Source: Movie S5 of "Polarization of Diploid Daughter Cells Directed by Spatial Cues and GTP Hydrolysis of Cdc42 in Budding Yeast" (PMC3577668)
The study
The authors combine live-cell imaging and mathematical modelling to study how daughter cells of a/α diploid Saccharomyces cerevisiae choose the site where they polarize and make their first bud. They compare wild type with mutants lacking a Cdc42 GTPase activating protein, a cortical landmark protein, or both.

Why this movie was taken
It shows diploid cells homozygous for a deletion of BUD8, which encodes a putative marker of the pole distal to the previous division site. The same field is shown twice, in greyscale. Left: Gic2-PBD-RFP (tdTomato fused to a p21-binding domain), a reporter of active Cdc42 (Cdc42-GTP). Right: Cdc3-GFP, a septin, marking the site and timing of cytokinesis. Cells were on a slab of SC-Ura medium at 23–24 °C. Spinning disk confocal, maximum intensity projections of Z-sections 0.4–0.5 µm apart, one time point every 2 min; 27 frames. No clock or scale bar is visible in the first and last frames.

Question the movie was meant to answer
Where is active Cdc42 over time in cells without Bud8, and how does its position relate to the septin signal before, during and after division?

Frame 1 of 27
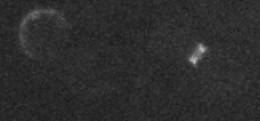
These are two a/α yeast cell bodies still joined at the neck, and the small GTPase Cdc42 decides where each will grow next. Active Cdc42, read out by Gic2-PBD-RFP, recruits effectors that direct actin and secretion to one patch of cortex. From other work, cortical landmarks bias that patch through the Rap1-like GTPase Rsr1: Bud8 marks the pole distal to the division site, Bud9 marks the proximal pole, and Rax1 and Rax2 act with each of them (PMC3764181). Diploid daughters normally bud first at the distal pole, and the Cdc42 GAP Rga1 keeps Cdc42 inactive at the old division site (PMC7328677). Without Bud8, the test is where Cdc42-GTP gathers once the septins, marked by Cdc3-GFP, report division.

Now the cells are in a late budded stage, before cytokinesis. Cdc3 forms a single unsplit collar, flared at both edges like an hourglass seen side-on, so the septin ring has not yet separated into two. Cdc42-GTP lines a broad arc of one cell's cortex, facing away from the collar, and is not detectably enriched at the neck. That cell is probably the large bud, with the mother unlabelled on the other side. Active Cdc42 can therefore occupy distal bud cortex without Bud8, though spread out rather than focused into a budding site.

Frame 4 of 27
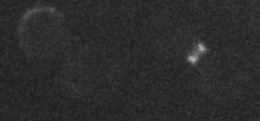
The bud is still in the pre-cytokinesis state, with septins holding a single collar and Cdc42 active over distal cortex but not concentrated into a stable site. Over about 6 minutes the Cdc42-GTP arc weakens, most clearly along one flank, while the far end keeps signal. Small brighter patches do not hold their place from one time point to the next, so no patch has yet won. This would fit bud-tip polarity dispersing late in the cycle, when Cdc42 activity is known to fall before division; photobleaching may add to the overall dimming.

Cdc3 still shows no separation into two rings along the mother–bud axis. Its two bright ends are the sides of one collar seen edge-on, and its middle now looks a little dimmer. That could be early septin rearrangement before splitting, but the change is too slight to settle it. Active Cdc42 remains undetectable at the neck, so no proximal site has appeared.

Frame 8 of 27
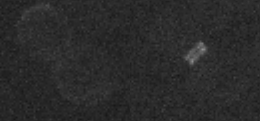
The neck is entering cytokinesis: over these 8 minutes the Cdc3 hourglass gives way to two parallel bands, one facing each cell, with a dim gap between them. The neck first sheds septin: Cdc3 drops by about a quarter in the first 4 minutes, as the collar loses its flare and broadens, then levels off. A drop that stops is not what bleaching would give, and it matches the 20–30% net loss of septin reported at this transition, when filaments partly disassemble and reorganise from hourglass to double ring (PMC8656427). The gap is clear only at the last time point. In other work, the split gives the actomyosin ring access to the membrane so that it can constrict.

Active Cdc42 withdraws from the bud's flank, lingers as a cap at the far end, then drops as the split becomes distinct. A faint rim also outlines the mother's far cortex at that last time point, and weak signal flickers on her cortex beside the neck. The reporter inside the bud does not dim meanwhile, so bleaching is a poor explanation; reporter is probably released from the bud tip and redistributed. Neither pole holds a focused Cdc42-GTP patch, so the next site is still undecided.

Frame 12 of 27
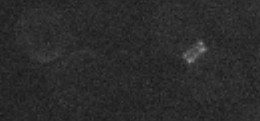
The daughter's active Cdc42 has switched poles: without Bud8, it now gathers at the proximal end, beside the neck, soon after the septin split. The last distal rim fades and is gone within about 4 minutes. Gic2-PBD-RFP appears first as faint specks on cortex flanking the neck in both cells, then as an arc on the probable daughter that briefly runs along the near half of her septin ring. This tightens into one bright patch just outside that ring's edge, and 2 minutes later relaxes into a weaker arc in the same place. The brightening cannot be bleaching, so Cdc42 is being activated locally, but the cluster is not yet stable.

Proximal landmarks acting through Rsr1 probably bias this choice; in diploids whose only pole marker is Bud9, about two-thirds of newborn daughters bud first at the proximal pole (PMC3764181). The bright patch sits beside the division site rather than in it, as expected if Cdc42 GAPs such as Rga1 still restrict that zone, though the earlier overlap shows the limit is not sharp. The mother shows only a faint arc near the neck's opposite edge. Cdc3 stays as two closely spaced rings, the daughter's now the dimmer, so polarization begins while both old rings persist.

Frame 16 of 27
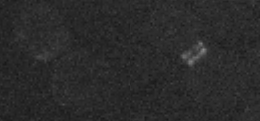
The daughter keeps returning to the same proximal site without yet holding it. Over these 8 minutes Cdc42-GTP spreads along an arc next to the neck, tightens into a small patch, drops to almost nothing for one time point, then reappears in nearly the same place, just outside one edge of the septin rings. Bleaching cannot explain the recovery, and the maximum projections make focus a less likely cause, though the signal is close to noise. In haploid daughters, Cdc42-GTP also fluctuates around the septin ring in early G1 before its axis settles, probably through delayed negative feedback (PMC7328677). A persistent proximal landmark acting through Rsr1 would probably explain why this cluster re-forms at the same spot.

The mother's faint arc near the neck fades, and weak Cdc42-GTP shows instead on her flank, on the same side as the daughter's patch: a speck first, then a thin arc, then almost nothing. It never focuses, so she has no clear site. The two Cdc3 rings move apart while staying parallel, and the gap between them deepens by the end. The daughter-side ring stays patchier and dimmer than the mother's, perhaps from early unequal disassembly. No new septin ring marks the Cdc42 patch, so bud-site assembly has not visibly begun.

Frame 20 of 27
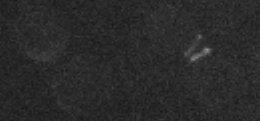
The two cells are probably starting to separate while the daughter keeps its active Cdc42 at the proximal pole. The septin rings are still parallel 2 minutes into this interval, then splay steadily into a V of about 25° over the next 6 minutes, opening at the edge away from the daughter's Cdc42-GTP. That suggests the septum is giving way on one side first; in other work, daughter-made enzymes digest it after cytokinesis. The daughter's Cdc3 ring loses roughly 40% of its signal over the same minutes while the mother's barely changes, strengthening the case for unequal disassembly over uniform bleaching.

Cdc42-GTP spreads from beside the neck along the near half of the daughter's ring, tightens into a patch just outside it, then relaxes into a broad, weak arc. The region persists but the cluster does not, consistent with a proximal cue without locked-in feedback; the brief overlap with the ring shows that exclusion from the division site is not absolute. In the mother, a thin Cdc42-GTP arc on the flank facing the daughter's patch comes, disappears for one time point and returns weaker, so she too revisits one region without focusing. No new Cdc3 ring appears, so neither cell has visibly begun bud assembly.

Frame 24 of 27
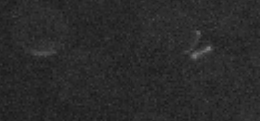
The daughter keeps renewing active Cdc42 at the same proximal site, next to the old neck, but still has not built a bud there. Over these 8 minutes Gic2-PBD-RFP strengthens beside the daughter's septin ring, tightens toward the ring's near edge, weakens, then recovers as a narrow arc whose inner end meets that edge. Gain after loss points to renewed local Cdc42 activation, and the constant location fits a proximal landmark probably acting through Rsr1. Feedback may be growing stronger, but the cluster is not yet a steady, compact patch. The mother's faint flank signal ends as a brief speck, leaving her without a detectable site.

The V between the Cdc3 rings opens further, from about 25° to 35°, as the daughter's ring swings away, supporting continued one-sided separation. The daughter's ring becomes a faint curve with its far end still bright, while the mother's loses only about a fifth of its signal, as expected of unequal disassembly. A thin Cdc3 streak beside the Cdc42 arc is probably old-ring remnant; new septin recruitment is possible, but one time point cannot show it.

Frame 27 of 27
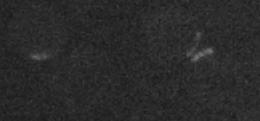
The daughter ends the movie with active Cdc42 still at its proximal pole, now drawn into a more compact cluster. Cdc42-GTP first shifts outward along the cortex, extends as a broad crescent reaching the old ring, then tightens within the last 2 minutes into a short patch whose inner end pulls back from the ring. The total signal in the cluster stays about level while its width falls by roughly a third and its peak rises, so this is active Cdc42 being gathered rather than clearly gained. Competition for shared polarity factors probably narrows it. The gap from the ring fits GAP exclusion of the division site, but one time point cannot show that the site is locked in.

The daughter's Cdc3 ring stays faint, and the outward streak disappears. Its end nearest the patch returns to about the level it had before a one-time-point dip, which is within the ring's fluctuation and gives no sign of septin recruitment. The rings hold their wide V, at about 40°. No new ring or bud appears. In this cell, loss of Bud8 leaves Cdc42 repeatedly polarizing mainly beside the division site, with brief overlap at the daughter's ring, rather than across it.

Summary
Yeast cells choose a bud site by concentrating active Cdc42 where cortical landmarks, positive feedback and GAP inhibition allow. At 0 min, Cdc42-GTP lined the probable daughter's distal cortex while Cdc3 formed one hourglass collar at the neck. Between about 6 and 10 min the neck shed about a quarter of its Cdc3, and two rings were clear by about 14 min. The distal Cdc42 signal weakened over the same period and was gone by about 18 min. Active Cdc42 then gathered at the daughter's proximal pole, forming a patch beside the neck by 20 min. It repeatedly spread, weakened and re-formed there, almost vanishing at 28 min and returning by 30 min, probably guided by the remaining proximal landmarks through Rsr1. The septin rings moved apart, then splayed from about 34 min into a V that reached about 40°, suggesting one-sided cell separation, and the daughter's ring lost more signal than the mother's. At 52 min Cdc42-GTP was a compact proximal cluster just outside the old ring. No new bud or septin ring appeared, so the final site was not confirmed.

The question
The movie answers this partly: clearly for the order of events in one pair, but not for the final bud site or for *bud8Δ* cells generally. Before division, active Cdc42 lies on distal bud cortex, away from the single septin collar (frame 1). During the septin split it fades distally (frame 8). Afterward it accumulates at the proximal pole next to the daughter's septin ring (frames 12, 16 and 20), ending beside rather than across the division site (frame 27). Twice it ran briefly along the near half of the daughter's ring (frames 10 and 17), so exclusion is not absolute. The paper's wild-type movie starts alike: the daughter's distal cap disperses and weak signal shows by the neck for about two time points. There, however, Cdc42-GTP returns to the distal pole and stays. In its *rga1Δ bud8Δ* movie, the signal moves to the neck and stays across the division site, between the septin rings. Together these fit Bud8 drawing Cdc42 back to the distal pole and Rga1 limiting it within the division site, but each rests on one pair.

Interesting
First, the daughter's cluster nearly vanishes at 28 min yet returns to the same place. A stable landmark could provide memory while feedback is weak; Bud9 is the obvious candidate, although other work finds its signal weaker in newborn daughters than after maturation (PMC3764181). I am moderately confident in the recurrence, less in the cause. Faster imaging in *bud8Δ rsr1Δ* and *bud8Δ bud9Δ* cells, with a constant membrane marker, would test it.

Second, the septin V stays closed on the side where Cdc42-GTP clusters. The cluster precedes the tilt, but the wild-type pair also opens as a V while its daughter's Cdc42-GTP is at the distal pole, so a neck-side cluster is not needed for one-sided separation. It could still bias which side opens. Confidence is low. Scoring hinge and cluster positions in many pairs, with septum staining, would test this.

Third, the probable mother forms no lasting Cdc42 cluster, although mothers often start budding before daughters. Weak signal did recur on one of her flanks between about 24 and 40 min, on the side of the daughter's patch, then vanished. Polarization may be delayed there, or reporter levels or cell identity may mislead. Confidence is low. Longer imaging with Whi5 as a Start marker, a bud-scar stain and matched reporter expression would help.

